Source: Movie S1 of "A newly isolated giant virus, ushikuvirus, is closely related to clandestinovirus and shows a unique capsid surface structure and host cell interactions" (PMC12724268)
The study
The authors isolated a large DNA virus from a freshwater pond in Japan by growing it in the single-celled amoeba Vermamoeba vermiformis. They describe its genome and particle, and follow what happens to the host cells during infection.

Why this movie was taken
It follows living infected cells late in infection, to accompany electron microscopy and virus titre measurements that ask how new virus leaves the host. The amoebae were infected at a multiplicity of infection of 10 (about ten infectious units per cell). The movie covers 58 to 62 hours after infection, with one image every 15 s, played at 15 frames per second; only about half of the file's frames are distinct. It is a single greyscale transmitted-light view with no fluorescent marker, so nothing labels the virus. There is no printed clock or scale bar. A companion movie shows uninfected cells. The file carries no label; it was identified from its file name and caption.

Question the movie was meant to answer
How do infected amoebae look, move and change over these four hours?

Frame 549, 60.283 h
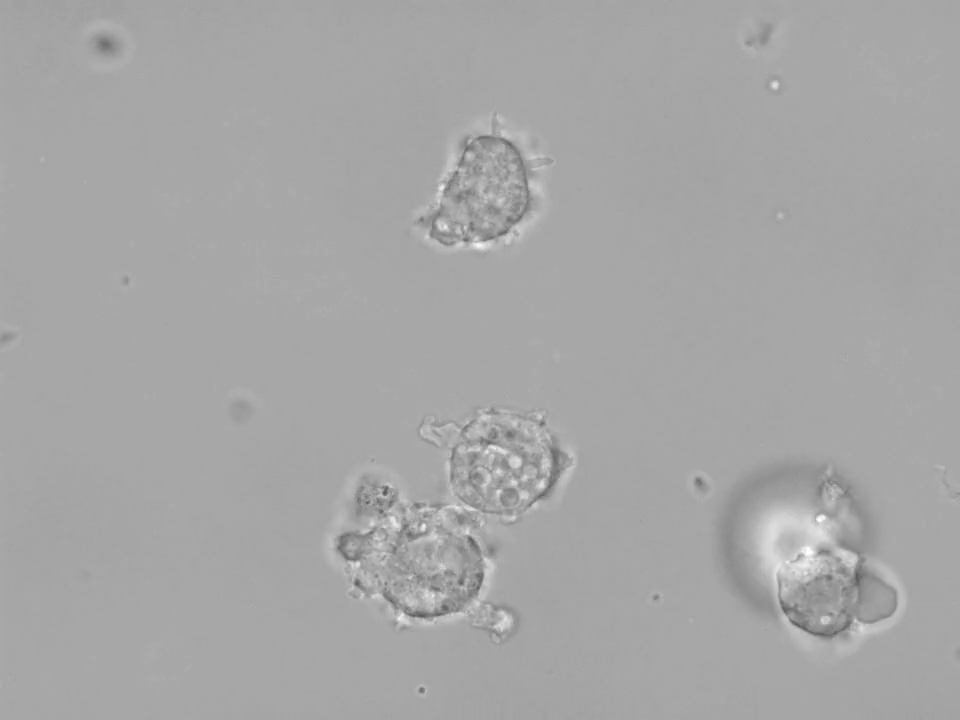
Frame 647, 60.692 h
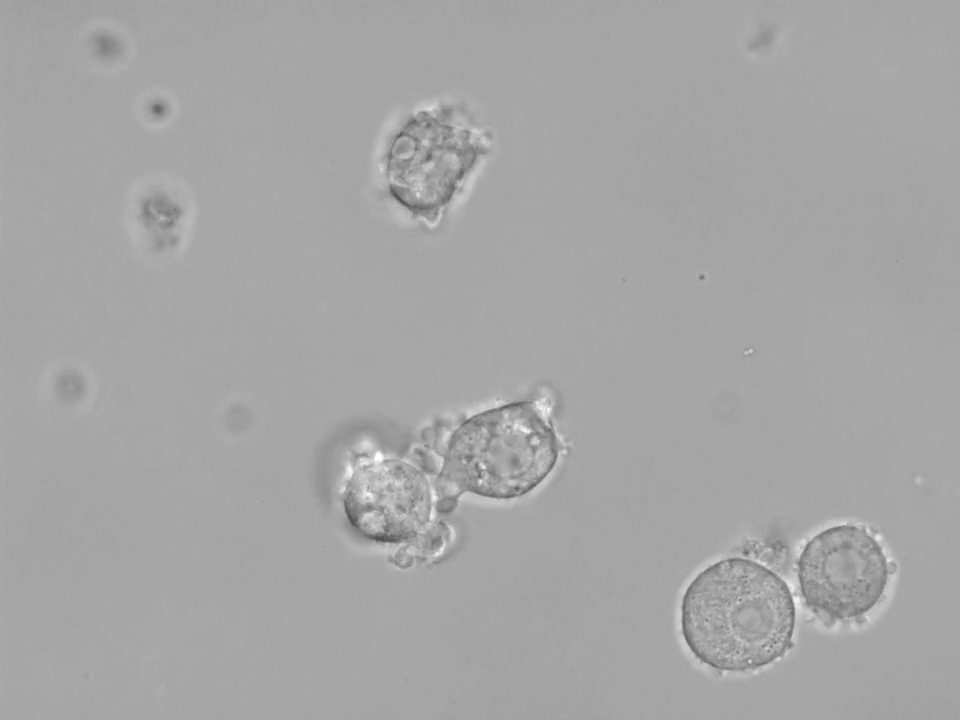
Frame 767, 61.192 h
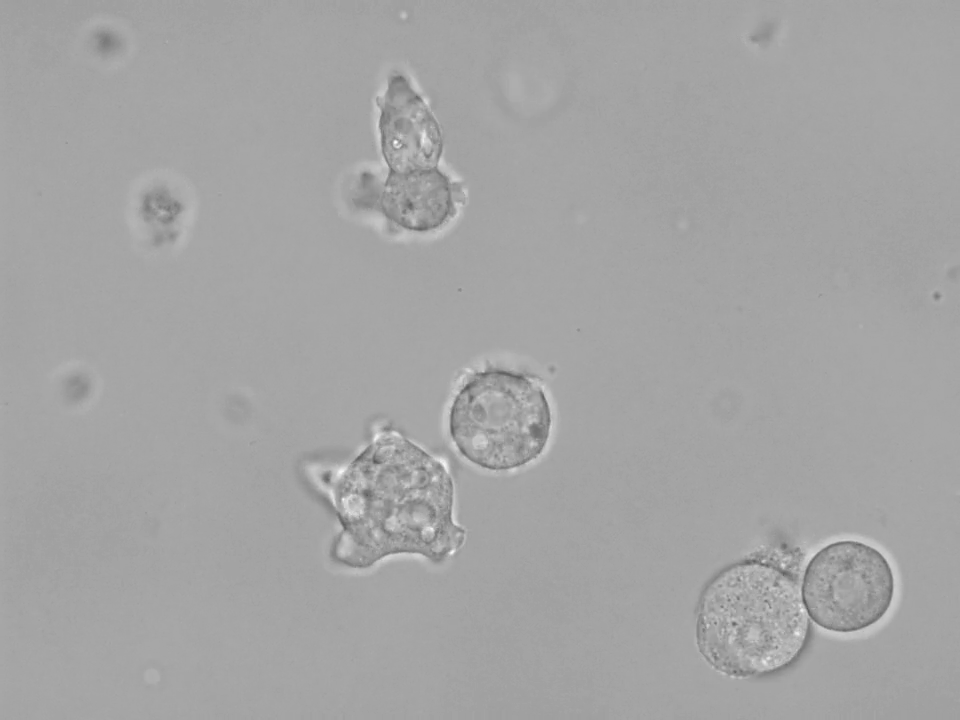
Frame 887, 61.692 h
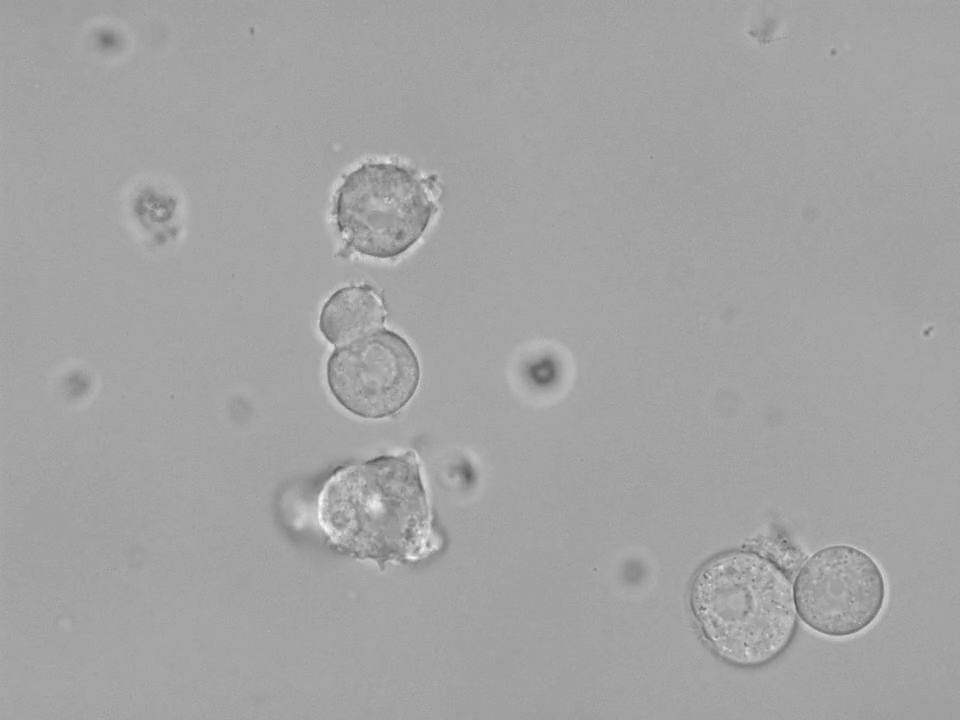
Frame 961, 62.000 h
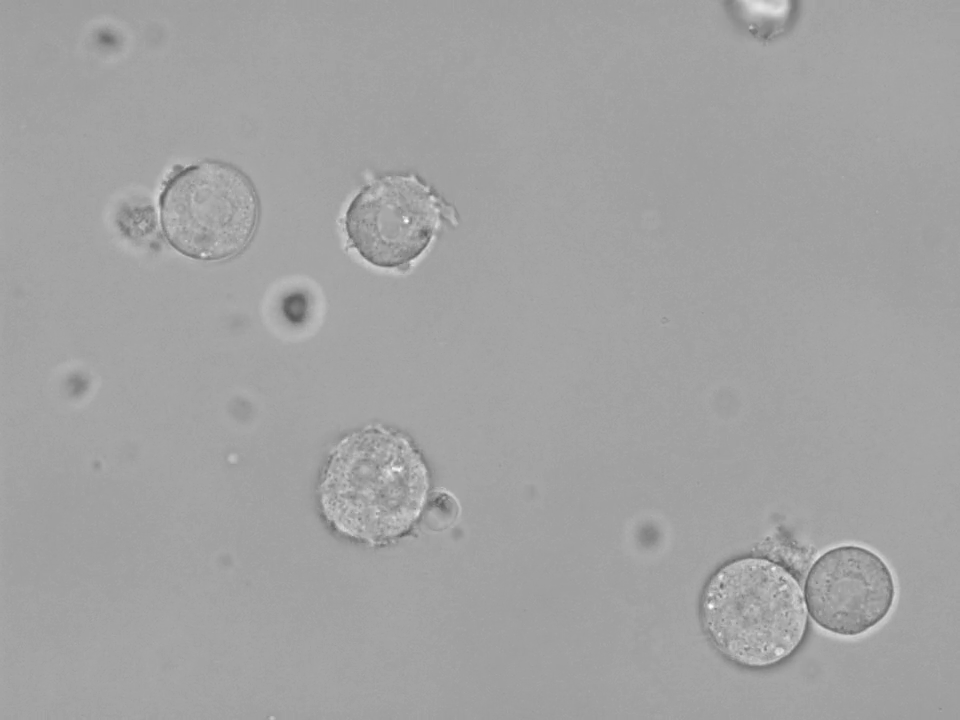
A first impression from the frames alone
A burst of large protrusions may come just before or during a switch to a smooth, quiet, fine-grained sphere. Seen: the smaller right-hand cell makes a large clear bulge near 60.28 h and a granule-filled lobe near 60.51 h, and is a smooth sphere with a plain ringed body from about 60.74 h until the end. The lower middle cell turns fine-grained, makes a giant lobe, and ends as a smooth sphere. The large right-hand cell goes from knobbly and vacuolated to smooth in the first half hour. Inference: quiescence may be a staged switch (vacuole loss, a contractile burst, then cortical lock) reached at a different time in each cell, not a gradual decline. Against it: the upper cell makes several giant blebs and stays active, and only two complete cases are visible.

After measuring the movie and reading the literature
Large blebs do not predict infected amoeba quieting
One of five tracked virus-infected amoebae stopped making large protrusions within minutes and stayed a smooth ball for 88 minutes, but large bulges also came and went at other times and in cells that did not become quiet, so this movie gives no evidence that they announce the change.

The decisive test, aligning many cells to the moment they fall quiet, cannot be run here: only one of five tracked infected cells completes the change. The tests that could be run went against a predictive burst.

Late in ushikuvirus infection the field holds coarse-grained amoebae that throw out knobs and lobes, and fine-grained smooth spheres. In the smaller right-hand cell, the bulges at 60.22 and 60.28 h and the lobe at 60.52 h are real. After 60.53 h its outline stays nearly circular for 88 minutes, to the end. That is a lasting loss of large protrusions within minutes, in one cell. Yet the same cell made bulges of similar size, by eye, at 59.5 and 59.83 h. The last lobe ends a series.

The lower middle cell has another order. Its texture fades from 60.75 h, it is round and fine-grained by about 61.5 h, and only then, at about 61.63 h, does a giant lobe appear. The cell moves about 260 pixels with the lobe mostly in front, which suggests travel, an inference. The movie ends with a cap still present, so quiet is not shown. The large right cell smoothed with no giant lobe in the frames sampled, and later became angular and bulged again.

Two further cells, upper and lower left, each made ten large-score episodes in four hours without lasting arrest; the upper was quiet for 15 minutes and then blebbed again. Texture also fell and recovered in both, so fading granularity is not a reliable stage either. In uninfected cells large scores are commoner, 23% against 3.7% of cell-frames, and the smooth fine-grained combination occurs in 0 of 773 cell-frames, although one large uninfected cell became partly finer and rounder.

The lobes are therefore best read as ordinary amoeboid activity that persists until a cell stops. Contraction, a cortical lock, vacuole loss and virus content are untested. Focus affects texture, and touching cells, debris and a poor track at 61.6-61.8 h limit the measurements.

The paper reports gradual smoothing and rounding without lysis and uses the movie only to support exocytosis (Figs 1, 3, 4, 6, 15; supplement). The nearest opened paper, on clandestinovirus in the same host, already describes lasting rounding without lysis, and minutes-long rounding is described for mimiviruses in Acanthamoeba. What remains new is the abrupt timing in one cell.

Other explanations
1. Burst then cortical lock (first reader), about 10%. For: last lobe at 60.52 h followed by lasting quiet in 1 of 5 cells. Against: bulges from 59.5 h; 20 large-score episodes in two cells without arrest; no giant lobe seen in the large right cell; lower middle endpoint unseen.
2. The lower middle lobe is directed travel by an already smooth cell, about 65% for this one cell; compatible with the best explanation. For: about 260 px displacement with the lobe mostly foremost. Against: adhesion and drift of a loosely attached cell untested.
3. Early encystment as the identity of the sphere, about 15%. For: the paper saw some virus-containing cysts. Against: no obvious wall by 62 h; untested.
4. Contact or light damage, about 10%. For: the arrested cell is pressed to a smooth neighbour. Against: it still blebbed for most of an hour after contact began near 59.7 h; imaged uninfected cells stay active.
5. Focus artefact: cannot produce 88 min without protrusions, but may explain part of every texture change.
Rivals 3 and 4 concern the sphere's cause and can coexist with the best explanation.

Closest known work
Nearest opened: PMC8383183 (passages), clandestinovirus in the same host: rounding from about 8 hpi, no lysis, cells remaining round for 7 days. Same endpoint; no bleb sequence in passages read. Left as new: only the timing of one cell's arrest and the co-existence of large lobes until then.
PMC11285858 (opened, passages): mimiviruses in Acanthamoeba; individual rounding can take a few minutes. Same fast rounding, different host and virus.
PMC8552732 (opened, passages): time-lapse of four giant viruses in Acanthamoeba; the route to rounding varies; bridges and rotation. No bleb match in the word search.
PMC10100661 (not opened, abstract opening): nucleus and vacuole changes in infected Acanthamoeba.
PMC3794519 (not opened, abstract opening): rounding, vacuole loss and actin/RhoA in Entamoeba encystation.
PMC5425256 (not opened, abstract opening): virus-induced contraction and blebbing via RhoC-ROCK in vaccinia infection.

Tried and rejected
The first segmentation gave no output, and its faster version stopped at frame 493; replaced by a check. Forward tracking swapped the touching right-hand cells, so those small-right numbers were discarded for a backward track. 'Texture loss precedes arrest' was considered as a surviving stage and rejected as a predictor: texture fell and recovered in 2 of 5 cells. A statistical bleb-before-arrest test was not run, since n = 1 arrest. Searches 24-26, 34, 35 and 38 returned no bleb-then-arrest report for infected amoebae.

